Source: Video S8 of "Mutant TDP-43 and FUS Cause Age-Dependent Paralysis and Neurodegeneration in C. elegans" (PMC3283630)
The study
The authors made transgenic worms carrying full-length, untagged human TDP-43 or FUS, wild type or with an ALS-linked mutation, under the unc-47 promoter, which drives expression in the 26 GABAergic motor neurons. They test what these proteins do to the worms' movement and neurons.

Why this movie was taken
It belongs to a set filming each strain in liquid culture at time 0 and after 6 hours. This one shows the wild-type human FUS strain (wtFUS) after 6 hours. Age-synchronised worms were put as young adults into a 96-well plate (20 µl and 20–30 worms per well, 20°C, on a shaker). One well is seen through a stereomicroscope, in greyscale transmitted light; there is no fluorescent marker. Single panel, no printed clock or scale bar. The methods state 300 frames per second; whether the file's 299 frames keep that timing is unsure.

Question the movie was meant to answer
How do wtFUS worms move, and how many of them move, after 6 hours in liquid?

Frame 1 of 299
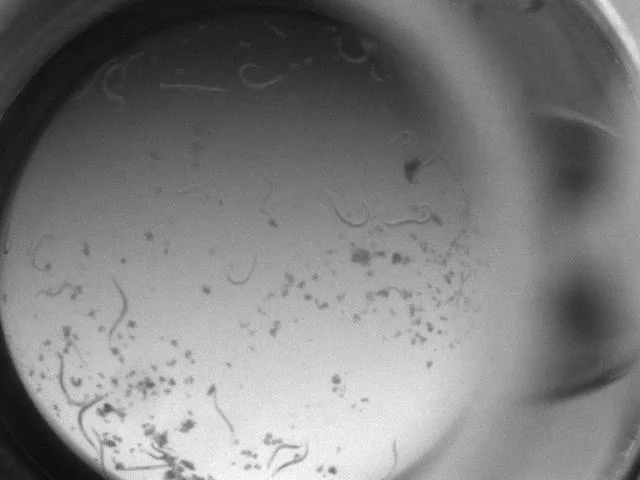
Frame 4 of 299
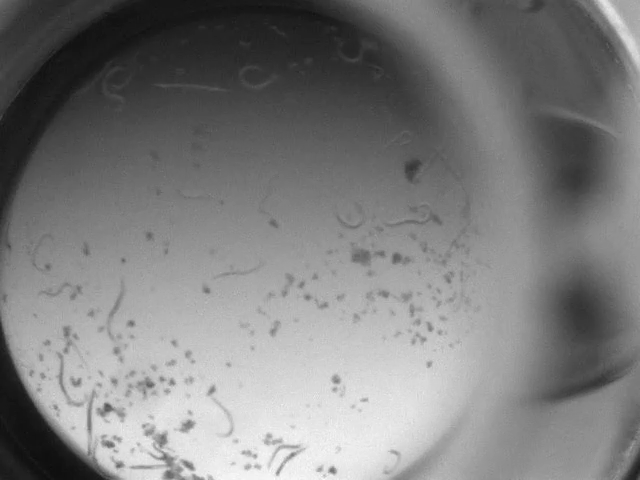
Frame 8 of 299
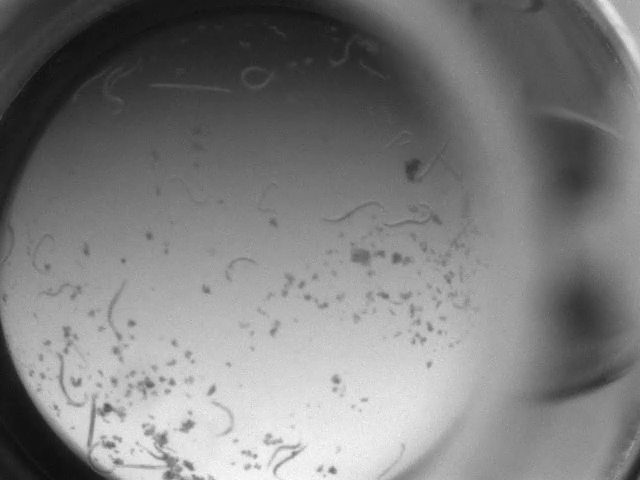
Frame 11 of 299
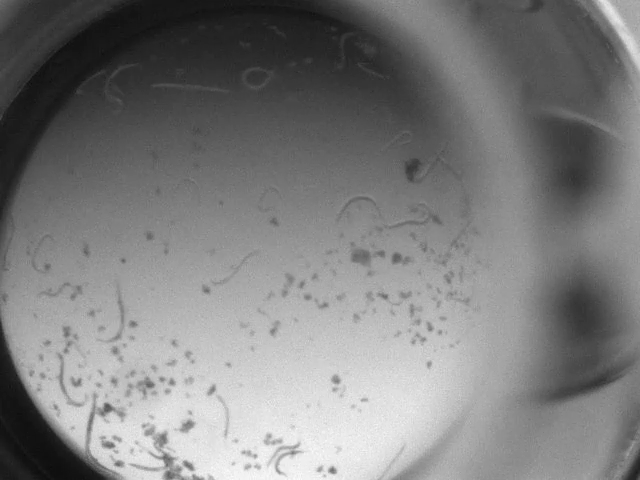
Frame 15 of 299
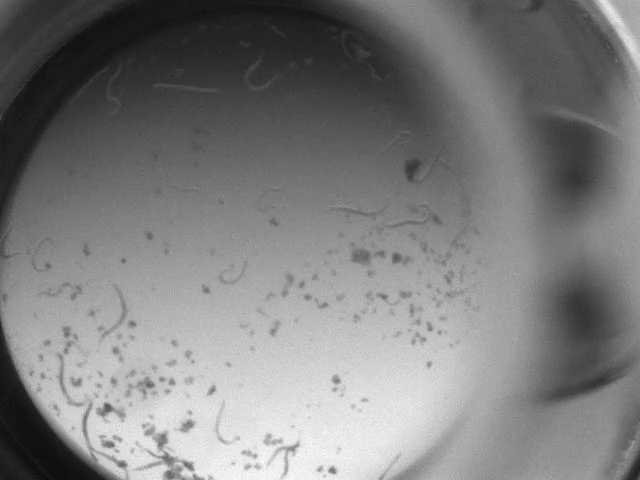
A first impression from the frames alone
One animal passes from rhythmic swimming to slow bending, then to a held straight posture, within the clip. Frames show two-sided reversals at about 25 frames per cycle until about frame 70. After that come bends lasting tens of frames, then a straight body from about 216 to 261, and finally one hooked end that is held. Nearby swimmers keep their rate, so a change in the fluid or the camera does not explain it. Catching the transition within one animal separates a state switch from a fixed movement defect. Quiescence, fatigue and weakening inhibition all remain possible (inference). It was already the slowest two-sided swimmer before it stopped, so slowing may precede arrest.

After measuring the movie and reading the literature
One swimming worm slows to weak, lingering bends
One worm in the well stops its steady side-to-side swimming and then makes only slow, lingering bends for the rest of the clip; its 'held straight' pose is probably a bend seen edge-on, and two worms without FUS also slow down, though less cleanly.

What could not be tested comes first. The clip ends before the worm regains full speed, nobody touches it, and only one worm was tracked by its midline. The cause of the change is therefore inferred.

What is seen is clear in that one worm of the 20-30 in the well. For about 50 frames it makes regular C-shaped strokes, 11-13 frames per half-stroke. One longer stroke follows, and from about frame 70 each half-cycle takes about 50 frames. Angular speed drops from about 17 to as little as 1.5 degrees per frame. It is the same animal throughout, in a steady image. Fast swimmers elsewhere still cycle in about 16 frames late in the clip, although few image tiles could be measured and one window gave 37.

The reader's 'held straight' pose at 216-261 is probably an edge-on bend. Visible length shrinks by about 30%, a dark spot appears at the lower end, and length returns by frame 265. The pose is nearly still, as the reader said: in frames 241-260 it changes no more than debris does. But the worm does not stop for good, since it makes a large bend at 144 and a hook at 277-299.

Contact was overlooked. A neighbour's tip meets the lower end at frames 68-70, just before the C bend is held. This is one event, and earlier speck contacts did not stop the worm.

Is FUS involved? Two worms without FUS also slow at 6 h: one GFP worm, which recovers, and one N2 worm. They weaken a special link to FUS but are imperfect matches, because both were already slow or coiling at the start. None of the five other movies shows the same clean change, and three showed no slowdown to a crude detector.

The source paper plots only percent paralysed (Figure 10) and describes no within-animal switch in the passages read; Table S1 is lifespan. The nearest paper, PMC7478975, describes seconds-to-hours switching and motionless posing in wild-type worms; episodic swimming begins after about 90 minutes. Loss of GABA transmission slows swimming and is linked to long quiescent bouts, so FUS is not excluded.

I judge an ordinary episodic slowdown about 60% likely, perhaps prompted by contact. It is a single example of a known behaviour. One caution is inferred: a single look every two hours could score such a worm as paralysed.

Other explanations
1) Contact-triggered pause or tethering by debris or a neighbour, about 35% as a contributor (overlaps with the main explanation). For: the 1 observed collision (68-70) directly precedes the held C, and speck contact accompanies the long stroke at 46-62. Against: slow bending outlasts the collision by more than 200 frames, and earlier speck contacts (frames 13-45) did not stop it. One event cannot show cause.

2) Lasting fatigue or onset of paralysis, about 15-20%. For: 6 h time point, no full recovery in the clip; fatigue after a 90 min swim is published. Against: a large late bend at 144 and a hook at 277-299. Not excluded.

3) FUS-caused loss of inhibition, about 10%. For: loss of GABA transmission lowers swimming undulation frequency and unc-25 has long quiescent bouts. Against: the worm begins with large regular strokes, and 2 worms without FUS also slow. Untested: needs rates per strain.

4) Change of bending plane, about 80% for the 217-261 pose only. For: 30% foreshortening and an end-on spot; left-right bends occur in about 30% of wild-type swimmers. Against as the whole account: length is full at 155-215 while the half-cycles are already about 50 frames.

5) Two animals mixed up: under 3%.

6) Camera or fluid change: very unlikely. No drift or frozen frames, and the late tiles have a median period of 16 frames. Going against it cleanly: few tiles qualified (2-7 per window) and the 150-225 window gave 37, so 'neighbours keep their rate' is only loosely supported.

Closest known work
NEAREST: PMC7478975 (opened): wild-type C. elegans switch between active and inactive states in liquid on scales from seconds to hours, with short motionless 'posing' in a bent posture. Same: abrupt fall in activity within one animal. Differs: microfluidic chamber, activity pixels, bent rest posture; no FUS. What is left as new: only the posture detail of one wtFUS worm (slow bends, partly out of plane), not a new behaviour.
PMC2834598 (opened): swimming alternates with quiescence; GABA-deficient unc-25 has long quiescent bouts. Differs: minute-scale; no FUS.
PMC5385602 (opened): just over 90 min of continuous swimming, then an episodic phase; fatigue after swimming.
PMC7986531 (opened): impaired GABA transmission lowers swimming undulation frequency; a stable trait, not a switch.
PMC12593005 (opened): left-right bends among normal strokes in wild-type swimmers, prominent in the head; here head and tail could not be told apart.
PMC3407135 (opened): same strains and assay, percent paralysed; no within-animal transition in the passages read.

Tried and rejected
The automatic stop detector returned the target region, 1 unrelated main-movie site and 1 GFP 6 h worm (two entries), but missed the N2 slowdown, so its zeros in three movies are weak. The tile-period measure returned no period for the target, so stroke timing comes from the midline. The bend angle of -26 to -46 degrees at 226-261 is inflated by a speck merged into the mask and was not read as real bending. Skeleton-length spikes above 75 px are mostly merges and were ignored. The N2 and GFP worms were measured only as moving pixels in a fixed box, not by midline. A second main-movie worm goes the other way, nearly straight in the frames viewed from 1 to 32 and bending by 40; it was not measured.

